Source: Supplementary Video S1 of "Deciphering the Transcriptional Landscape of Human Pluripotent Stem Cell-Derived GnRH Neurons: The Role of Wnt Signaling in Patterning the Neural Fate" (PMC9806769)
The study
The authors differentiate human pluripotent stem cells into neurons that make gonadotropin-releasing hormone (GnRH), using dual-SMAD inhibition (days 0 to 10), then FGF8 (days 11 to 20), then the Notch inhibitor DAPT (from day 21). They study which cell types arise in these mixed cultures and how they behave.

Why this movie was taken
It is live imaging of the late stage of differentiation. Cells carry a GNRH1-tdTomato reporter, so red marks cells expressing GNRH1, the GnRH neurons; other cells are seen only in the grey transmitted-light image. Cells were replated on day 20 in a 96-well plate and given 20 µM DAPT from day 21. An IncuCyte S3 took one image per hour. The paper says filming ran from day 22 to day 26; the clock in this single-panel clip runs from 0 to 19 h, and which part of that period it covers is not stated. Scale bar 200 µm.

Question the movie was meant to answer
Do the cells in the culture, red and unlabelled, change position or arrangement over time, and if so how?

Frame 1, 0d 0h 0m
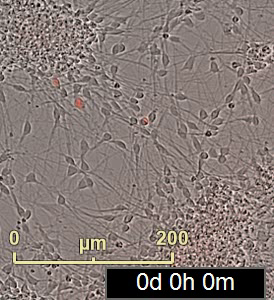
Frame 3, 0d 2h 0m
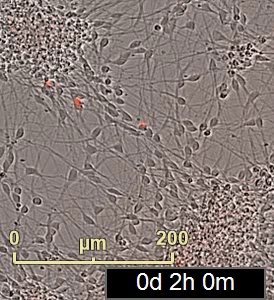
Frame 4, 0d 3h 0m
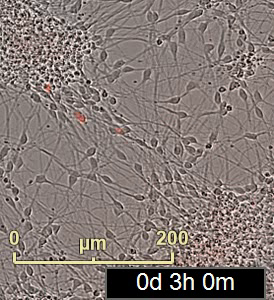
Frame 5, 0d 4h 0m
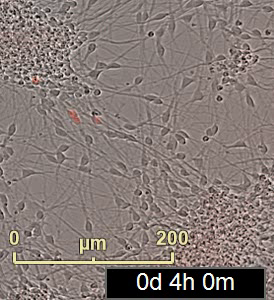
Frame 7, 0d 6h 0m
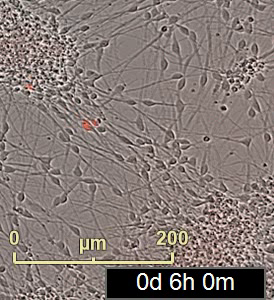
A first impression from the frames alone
One GnRH neuron shows three motility states: slow creep, a four-hour stall, then a sustained run about four times faster. Seen in frames: by eye against the margin neuron, the cell gains roughly 50 µm over 0-6 h (about 8 µm/h), makes almost no net progress over 7-11 h while its body rounds, then gains roughly 185 µm over 11-16 h (about 37 µm/h, including a few µm/h of aggregate separation). Heading along the strand is similar before and after the stall. Established knowledge: GnRH neurons migrate in a saltatory way. Inference: this looks less like regular alternation of bursts and pauses and more like a change of mode, for example from a branched to a single leading process, a change of track, or a change in maturation or substrate tension. The strand also straightens around this time, so a mechanical trigger is possible. It is one cell at hourly sampling.

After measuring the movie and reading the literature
One GnRH neuron waits, then runs five hours
In one movie, one of three human GnRH neurons stayed nearly still for hours and then ran about 165 µm in five hours to a far cell clump, while a second crossed the other way in shorter bursts and a third never ran.

This rests on one long run, in 1 of 3 labelled cells of one movie. Two things could not be tested: whether the strand carried the cell, and what set it off.

Two aggregates of human neurons are joined by a loose tract of neurites, with three red GnRH neurons on or beside it. The first reader saw the brightest creep, stall, then run. I re-measured it after removing large frame jumps, registering to each aggregate separately.

The stall and run are real. From 7 to 11 h the cell makes no net progress, about -1 µm/h with 2 µm scatter; from 11 to 16 h it moves 155-176 µm almost straight at 31-35 µm/h, then slows at the far aggregate. It is the same cell before and after touching a dimmer one at 6 h, and refitting both positions there changed nothing.

The third state is doubtful. Early creep is 5.4 µm/h against one aggregate and 2.2 against the other, since the aggregates drift apart at about 5 µm/h. Change-point fits agree on breaks at 11 and 16 h, but an earlier break adds essentially nothing. Creep differs from stall in only one of three reference frames (p = 0.03, 0.065, 0.17). Rounding does not mark the stall.

The other two cells limit the claim. The dim cell crosses the other way with fast hours at 2-3 and 8-9 h, 2 of 15 steps over 20 µm (3 of 15 in one frame). Its bursts are short, and its speeds do not fall cleanly into two classes. The margin cell has no fast hour in 16. Bursts in opposite directions at different times make a single pull on the strand less likely (inference). The direct flow test does not count: its matching found the red cell's own known step in only 8-12 of 19 hours.

The source paper says GnRH neurons move along tracts into nodes, citing this video; I found no speeds or pauses in the passages read or in Figs 3, S5, S6 and S7.

Intermittent migration is established. Mouse explant GnRH neurons are saltatory at 12-16 µm/h, and rat slice averages are 9-13 µm/h. The nearest work, mouse cortical neurons on fascicles between clusters, gives about 50 µm/h with a fraction immobile. What is left as new is one human GnRH neuron with a stall and run this long. I judge ordinary intermittent migration about 70% likely; a change of mode needs many cells filmed every few minutes.

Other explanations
1. A true three-state programme, or a lasting change of mode (maturation, leading-process remodelling, change of track): about 15%. For: UL creep/stall p = 0.03; A's five fast steps are consecutive (chance 0.0013 in random order, post hoc). Against: creep nearly vanishes in the LR frame. Contiguity shows persistence, not cause; processes were not resolved.
2. Passive carriage by strand straightening or aggregate pull as the main cause: about 12%. For: aggregates move apart about 5 µm/h. Against: the run is about six times faster, and C's fast hours go the other way at other times. Direct test uninformative: patches around A showed no shared shift, but the same matching recovered A's own known step in only 8 of 19 hours (12 of 19 with a larger patch), and in 2 of 5 run hours.
3. Identity swap or stage jitter: about 3%. Against: size and brightness either side of the overlap; agreement of three reference frames.
Contributor, not exclusive: the stall starts as A meets C and debris at 6-8 h (separation 11 µm at 6 h). Against a full explanation: separation is 60 µm by 9 h and the stall lasts two more hours. Single event; about 15% that it contributed.

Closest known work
Nearest: PMC2440755 (opened), mouse cortical neurons on fascicles between clusters; moving cells average 53 and 47 µm/h, 15-21% immobile over 30 min, arrhythmic saltatory steps. Same geometry and speed range; differs in species, cell type, 2-min sampling. Left as new: one human GnRH neuron with a multi-hour stall then a five-hour run.
PMC6637222 (opened): review; mouse explant GnRH neurons 12-16 µm/h, saltatory (citing Casoni 2012, not opened). Same cell type; slower mean.
PMC4771921 (opened): rat GnRH neurons in slices, 5-min imaging up to 36 h, 9-13 µm/h, averages only in passages read.
PMC3236753 (opened): in vivo mouse interneurons, 41% move under 5 µm in an hour; mean rates about 31-45 µm/h.
PMC7556871 (opened): neuroblasts alternate migratory and stationary phases; blocking autophagy lengthens the latter without changing in-phase speed.
PMC6521704 (opened): GnRH explants, start-to-end rates over 45 min. PMC13400967 (opened) and PMC7075073 (opened): related human GNRH1-TdTomato work, no single-cell tracks in passages found. PMC6406018 (opened): no match.

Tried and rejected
Three distinct speed states: not supported beyond two. Rounding as a mark of the stall: against; a related paper calls the reporter nuclear, so red shape may mainly show the nucleus. 'Same heading before and after': early heading depends on reference, 12° UL, 27° mean, 68° LR, against 39°, 42°, 47° in the run. Identity swap: rejected. Jitter as source of the run: rejected. Passive-flow test: failed its positive control, not counted. Clean two-state split in C: not established. Whole-frame registration: poor block agreement, not relied on.

